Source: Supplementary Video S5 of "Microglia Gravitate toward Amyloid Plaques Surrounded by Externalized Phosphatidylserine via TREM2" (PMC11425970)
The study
The authors co-culture human iPSC-derived microglia and neurons, alongside brain assembloids and an Alzheimer's mouse model, to ask how externalized phosphatidylserine (PtdSer) and the receptor TREM2 bear on how microglia deal with amyloid-beta (Aβ).

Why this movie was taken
It shows the isogenic control microglia (normal TREM2); a companion movie shows TREM2 loss-of-function microglia. Neurons were given 2 µM pHrodo-tagged oligomeric Aβ overnight, then labelled microglia were plated on top. Live spinning-disk confocal stacks were recorded for up to 2 h and surface-rendered in IMARIS. Colours: pink/purple, microglia (CellTracker Deep Red); red, pHrodo-Aβ (pHrodo brightens in acidic surroundings); blue, PtdSer (PSVue dye). Neurons were labelled with Memglow-488, but the figure legend lists no neuron colour for this rendering. A title card opens the file; a single 3D box follows, with author-added arrows and text. Scale bar 10 µm; a clock is printed at lower right (1:23:52.043 in the last usable frame, apparently h:min:s). Frame interval is not stated.

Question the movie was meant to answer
How do microglia with normal TREM2 behave over time around Aβ and PtdSer signals?

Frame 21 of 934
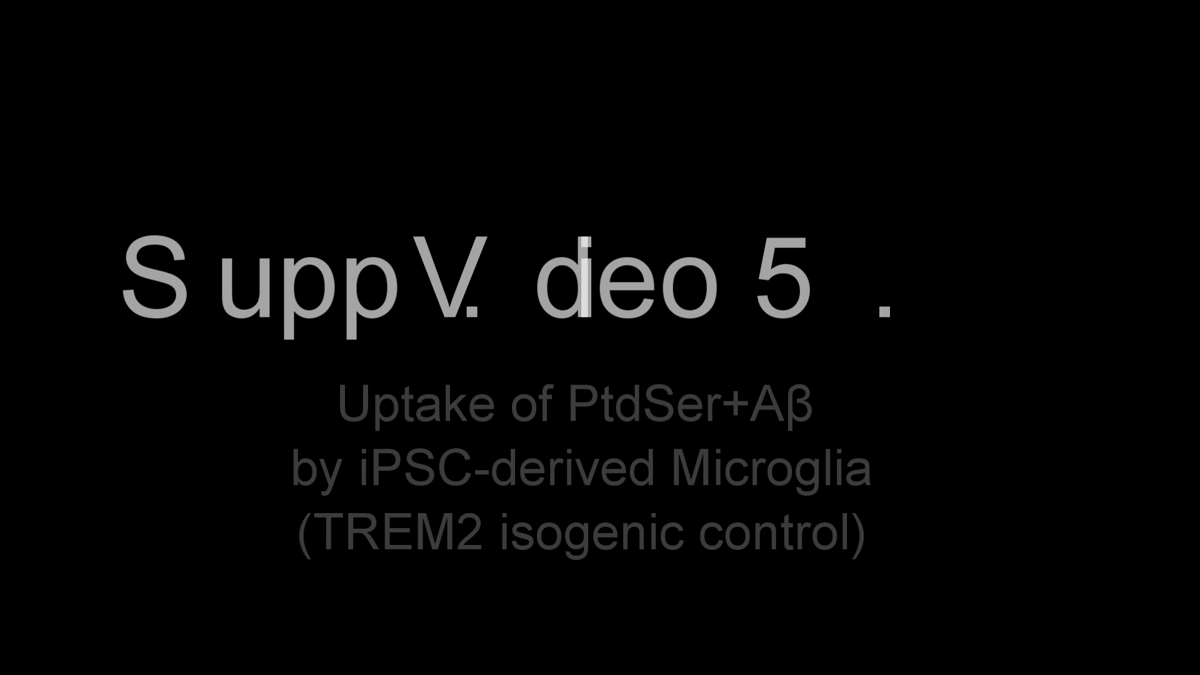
Human microglia, the brain's resident phagocytes, have been set down on neurons that spent the night with oligomeric Aβ. Healthy neurons keep phosphatidylserine on the inner leaflet of the plasma membrane, using ATP-driven flippases. Stress, calcium overload or caspase activity can let scramblases expose it outside, where it acts as an "eat-me" signal. In other work, microglial TREM2 binds anionic lipids including PtdSer, as well as Aβ and lipoproteins, and signals through DAP12 and SYK to actin remodelling, survival and phagocytosis. A microglion would then probe with its processes, wrap the target in a phagocytic cup and pass it to acidifying phagosomes and lysosomes.

The experiment asks whether microglia with normal TREM2 seek out and engulf material carrying both PtdSer and Aβ. PSVue reports exposed PtdSer, and pHrodo reports Aβ in acidic surroundings. Because the neurons were loaded first, pHrodo signal may already come from neuronal endolysosomes; brightness alone will not prove microglial uptake. Stronger evidence would be a labelled particle contacted, enclosed and carried along by a microglion.

No cells are visible yet: the title card announces "uptake" of PtdSer+Aβ by control microglia, which is the authors' interpretation, so the culture's starting state remains unknown.

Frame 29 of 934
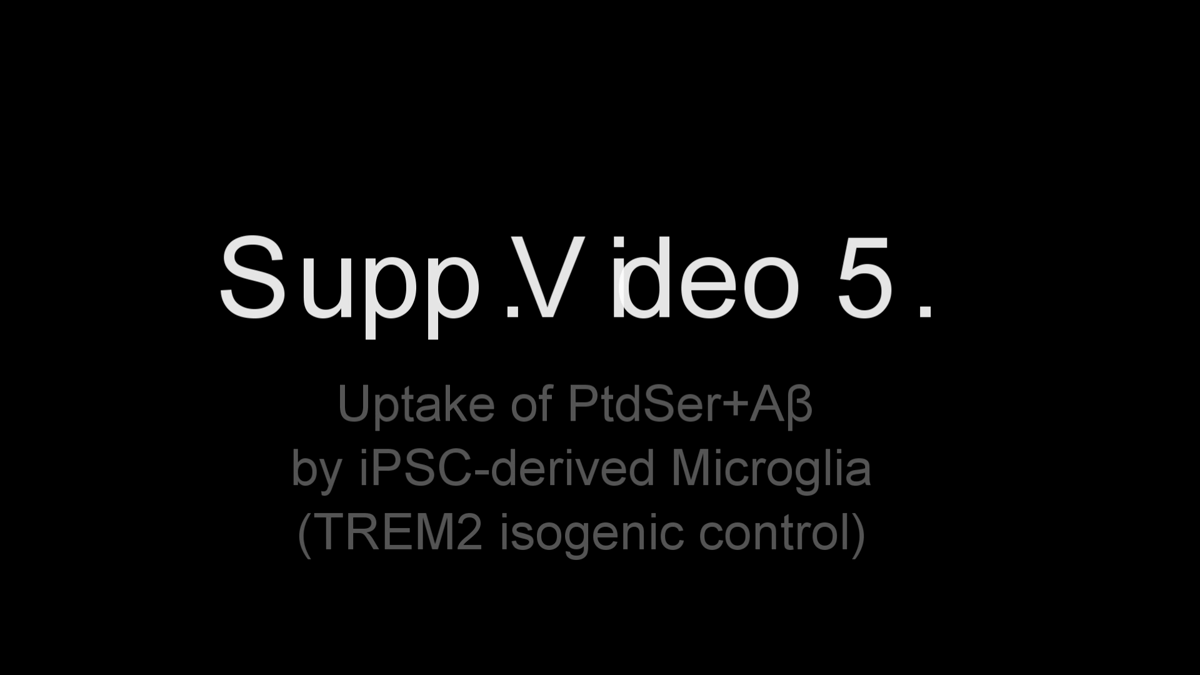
The microglia and neurons are still out of view; only the title card continues, so this interval gives no evidence about contact, engulfment or acidification, and the earlier expectations stand untested.

The card's one biologically useful term is "isogenic control": these microglia should share their genetic background with the TREM2 loss-of-function cells in the companion movie, apart from the TREM2 change itself. A consistent difference between the two could then be attributed to TREM2 more safely than one between unrelated donors, although a single field per genotype cannot separate that effect from ordinary cell-to-cell variation. This movie alone can show what TREM2-competent microglia do, but not that they need TREM2 to do it. Microglia also carry other routes to PtdSer, such as MerTK and Axl through bridging proteins, so any uptake seen later could involve several receptors.

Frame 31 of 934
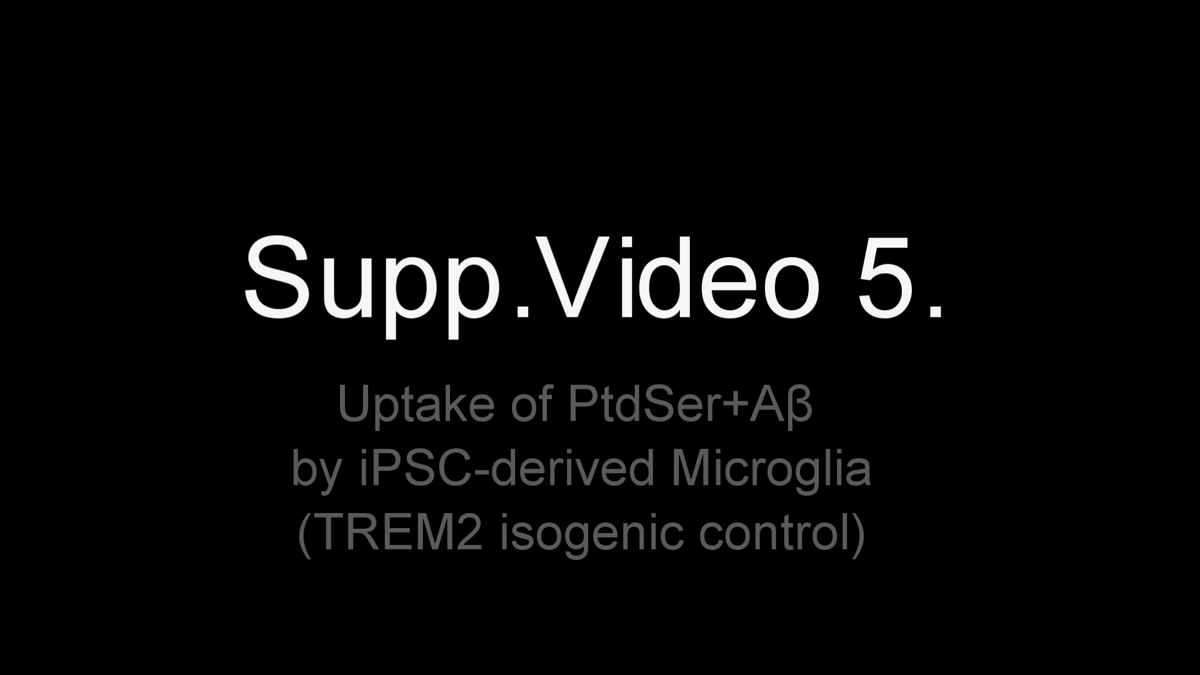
The microglia and neurons remain out of view behind the title card, so this interval carries no biological time and tells us nothing new about contact, engulfment or acidification.

When the culture appears, its first image will matter as a baseline. The microglia were plated on neurons before recording began, so some may already be touching or holding PtdSer- and Aβ-positive material. Any such cargo present at the outset would show where earlier handling had led, not uptake during the movie. The two labels also need separate reading: PSVue and pHrodo lying together would place exposed PtdSer near acidified Aβ, but could mean Aβ inside a stressed neurite, debris shed from it, or a phagosome within a microglion. Only following the same particle relative to the microglial surface could tell these apart.

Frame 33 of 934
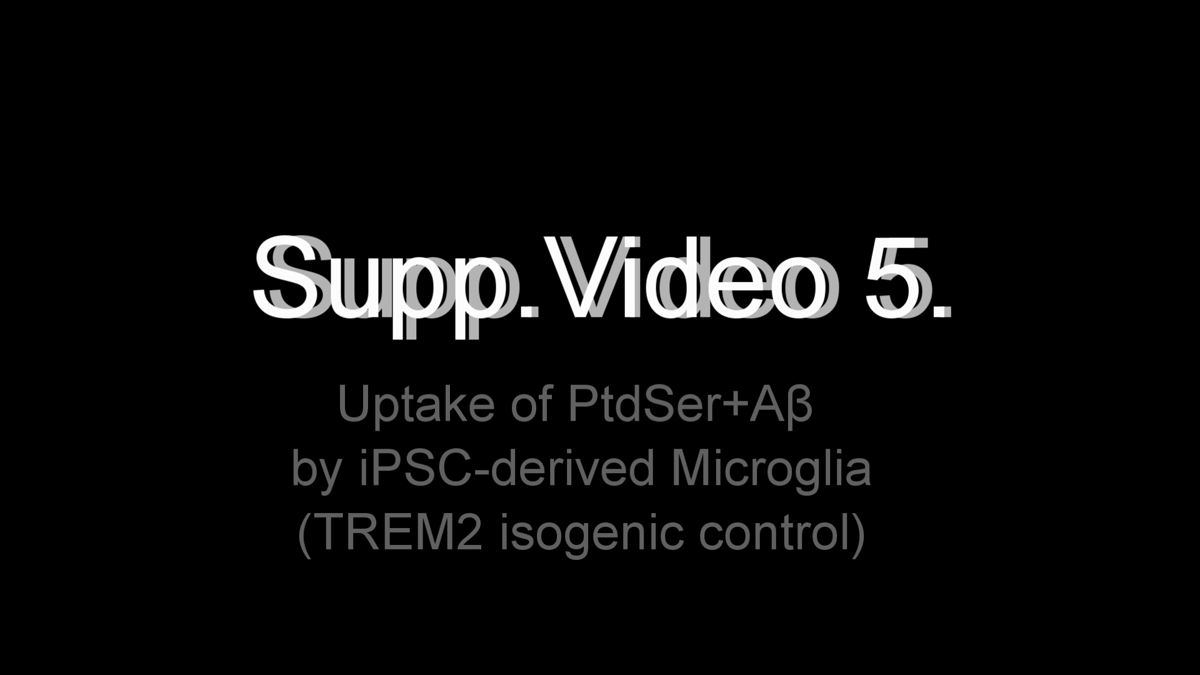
The microglia and neurons are still hidden; only the title lettering moves, so no step of recognition, engulfment or acidification can be read here and the earlier expectations stay untested.

Timing will be a useful test once the cells appear. In other macrophage-lineage cells, a phagocytic cup usually closes within minutes and the new phagosome acidifies over the following minutes to tens of minutes, while degradation takes hours. A recording of up to two hours could therefore catch capture and early acidification, but probably not complete clearance of Aβ. If a microglion takes up Aβ from a neutral site, pHrodo should brighten after enclosure; if the Aβ was already in an acidic neuronal compartment, the particle could be bright before any contact. The order of contact, enclosure and brightening will help separate these routes.

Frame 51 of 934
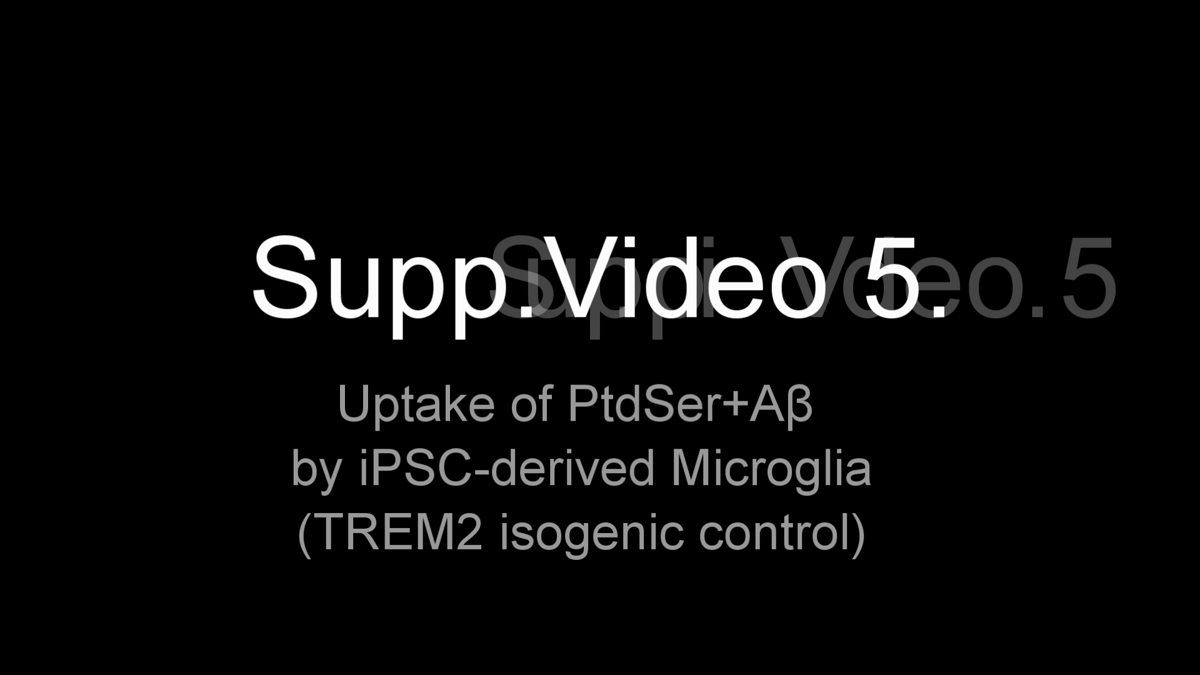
The microglia and neurons have still not appeared; the title card continues, so the culture's biology is no better known than before, and contact, engulfment and acidification all remain untested.

One further caution concerns where the PtdSer comes from. PSVue binds anionic membrane wherever the dye can reach it, so it does not by itself identify a neuron. In other work, living phagocytes can expose some PtdSer on their own surface, and dying cells of any type expose much more. A PSVue patch lying against a microglion could therefore be neuronal membrane being probed or the microglion's own membrane. A patch that starts apart from the microglion and is later drawn in would favour outside cargo, whereas one that always moves with the cell surface would leave its origin open.

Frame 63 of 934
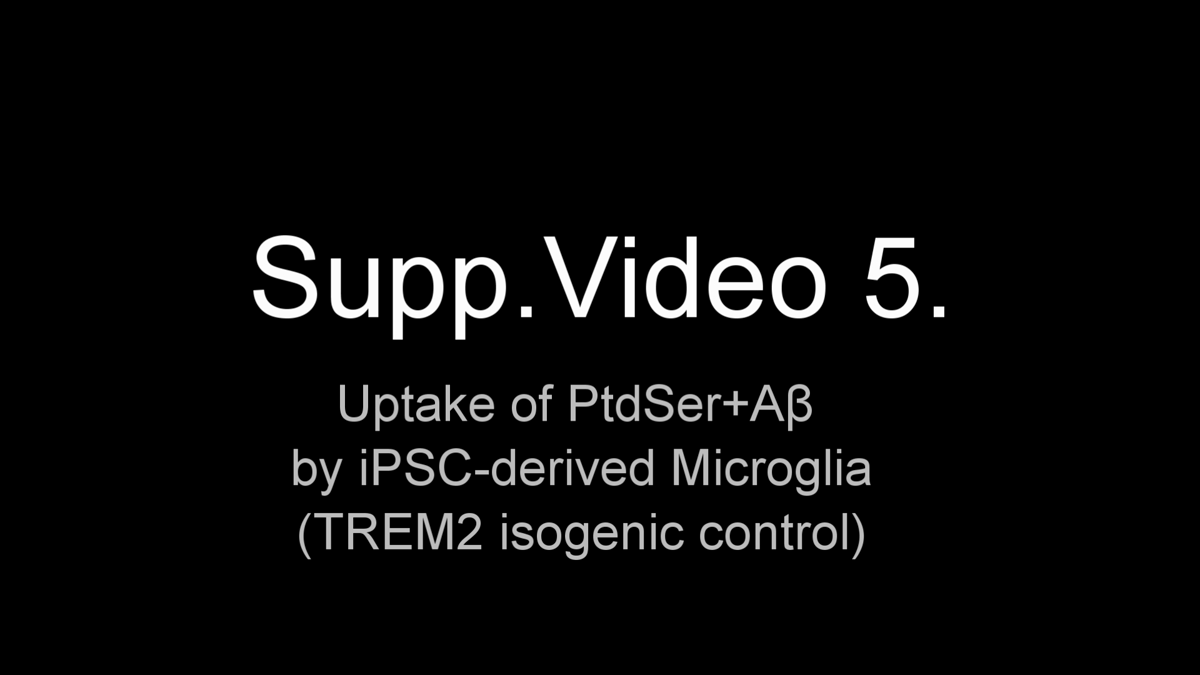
The microglia and neurons are still hidden behind the title card, so the culture's state is unknown and this interval shows nothing of recognition, engulfment or acidification.

The card's pairing "PtdSer+Aβ" does raise the question of why the two should travel together. In other work, Aβ oligomers bind anionic membranes, including those rich in PtdSer, and can disturb calcium balance enough to promote PtdSer exposure. Oligomer-loaded neurons might therefore mark their own damaged membrane, letting a microglion take Aβ and neuronal membrane in a single bite. That would resemble trimming of a neurite or synapse more than clearance of free peptide. If so, the two labels should move as one unit before and after capture; if they separate, or only one is taken, the link is looser. Neither outcome can be judged yet.

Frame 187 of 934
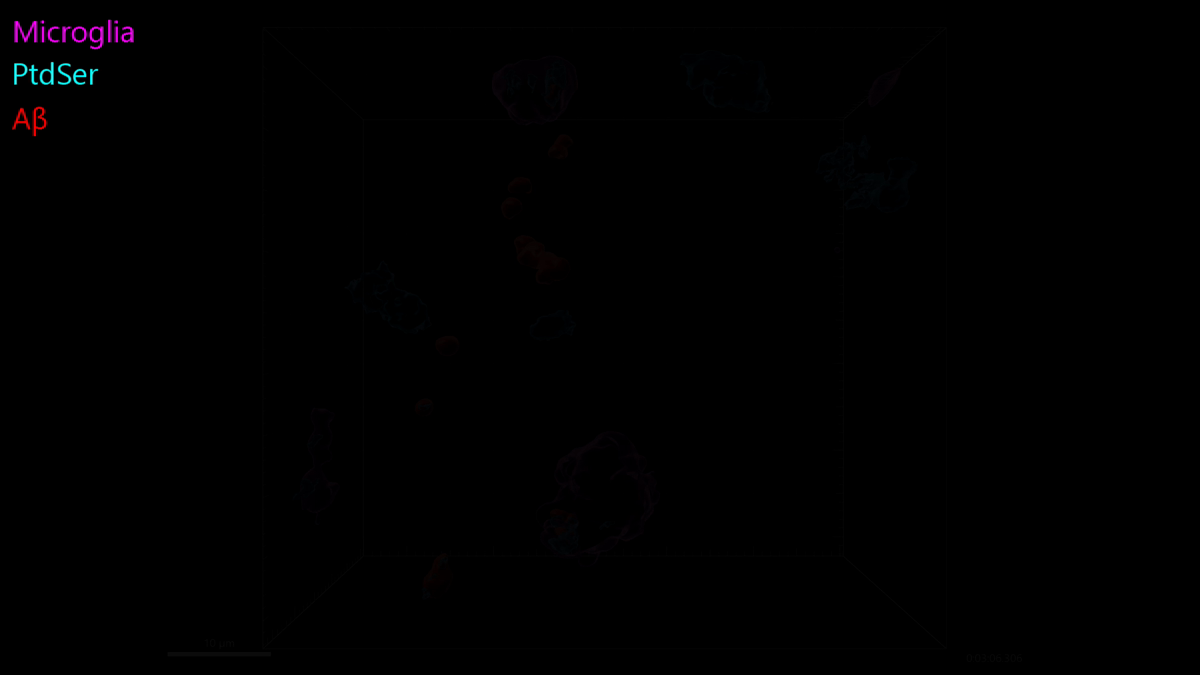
By about three minutes on the clock, some microglia already have PtdSer and Aβ associated with them, so this first view of the culture is a baseline, not evidence of uptake. The largest microglion, roughly 10 µm across and rounded, has a mixed PtdSer-Aβ cluster at one edge; another rounded cell overlaps PtdSer and a little Aβ, and a slender one overlaps PtdSer alone. These cells may have captured cargo after plating, but a single view cannot separate enclosed material from material lying in front or behind.

Several pHrodo-Aβ bodies sit well away from any rendered microglion. They are probably in acidic endolysosomes of the unrendered neurons, as anticipated, though residual pHrodo fluorescence outside cells is possible. Most lack PtdSer, and several larger PtdSer patches lack Aβ, while at least two free bodies carry both. The labels are therefore only partly coupled here, making those double-positive bodies the most informative candidates to follow.

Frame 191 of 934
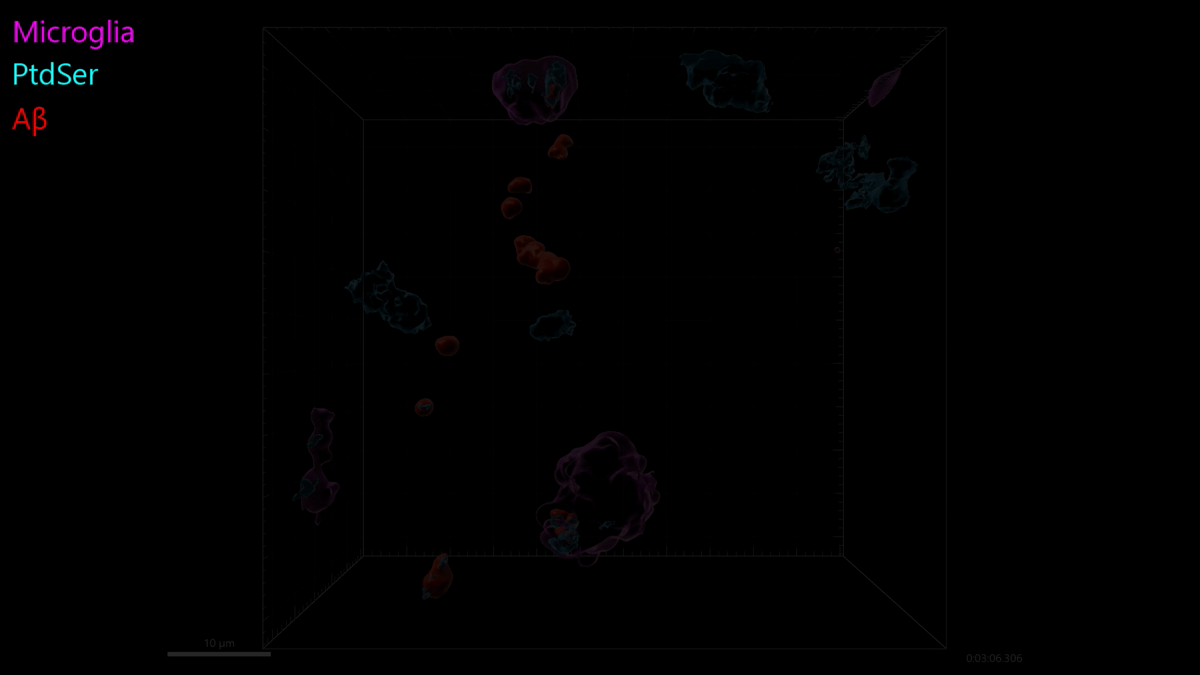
The microglia and their possible cargo have not changed: the clock still reads 3 min 06 s, so the brighter pHrodo here is the video fading in, not Aβ becoming more acidic.

The clearer view does refine the baseline. In the largest microglion, the cell outline loops around the outer side of the mixed PtdSer-Aβ cluster, as expected if the cluster lies in a phagosome or a deep cup, and a small PtdSer fragment sits separately within the same outline. In the slender microglion, by contrast, one PtdSer patch projects past the cell edge, so at least part of it is probably outside the cell, either neuronal membrane being touched or PtdSer exposed on the microglion itself. These cells may therefore be at different stages of handling PtdSer, but only movement over time, or a view from another angle, can separate enclosure from overlap in depth.

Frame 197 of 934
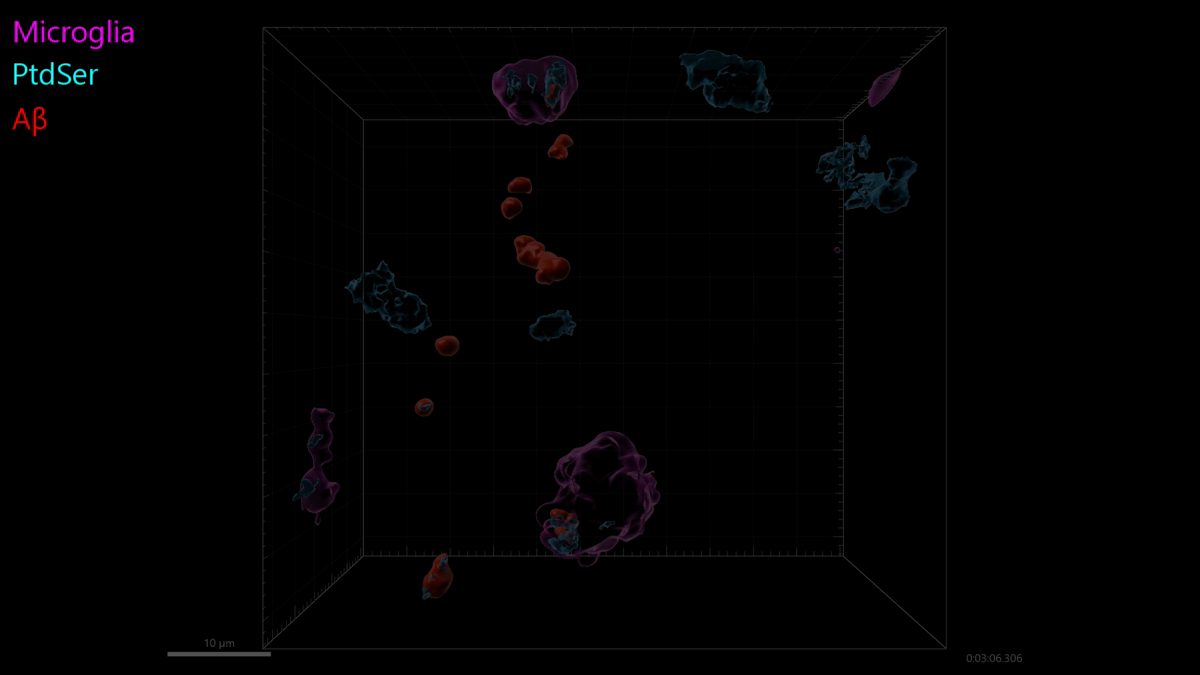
The microglia and their possible cargo are at the same moment as before: the clock still reads 3 min 06 s and the picture is only fading in, so no contact, engulfment or acidification can be read from this interval.

The size of the candidate cargo does hint at mechanism. The mixed PtdSer-Aβ cluster in the largest microglion spans roughly 3-5 µm, while Aβ oligomers measure only nanometres, so it cannot be a single oligomer taken up by ordinary endocytosis. It could be a membrane fragment or aggregate captured by phagocytosis, or several small endosomes merged by the surface rendering. The free double-positive body nearest this cell is of similar size, so a comparable package exists outside any rendered microglion. That fits capture of ready-made PtdSer-Aβ material, but does not show that the cluster arose this way.

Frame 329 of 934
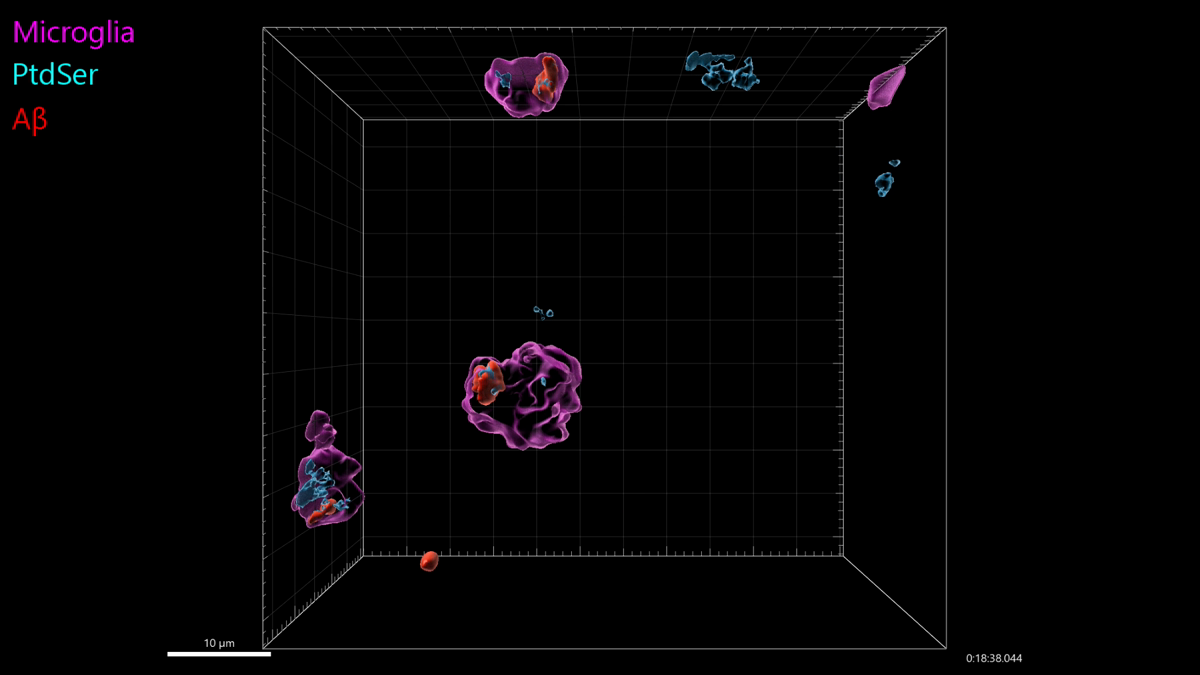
The largest microglion crawls across the culture carrying its PtdSer-Aβ cluster, which argues for firmly held, probably engulfed cargo rather than chance overlap. It moves about 9 µm by 9 min, mostly in one 3-min step, then slows, and the cluster shifts around the cell's edge with microglial surface sometimes passing over it. PtdSer on the cluster falls, as expected if a phagosome strips the membrane first, but it also shrinks on patches far from any microglion, so dye loss or bleaching is as likely.

The upper microglion may be touching free Aβ: at 6 min an Aβ pair abuts its edge, at 9 min free Aβ lies clear of it, and by 12 min that Aβ is gone. Aβ within the cell rises from a trace at 3 min to about a sixth of its outline at 19 min. Entry is not seen, however, and most of the rise came while the pair was still outside. The other free Aβ bodies move or vanish without visible microglial contact, so their loss cannot be counted as clearance.

The once slender microglion, cut by the side wall of the imaged volume, broadens before PtdSer and Aβ show strongly in it at 19 min. It may simply be bringing cargo it already held into view.

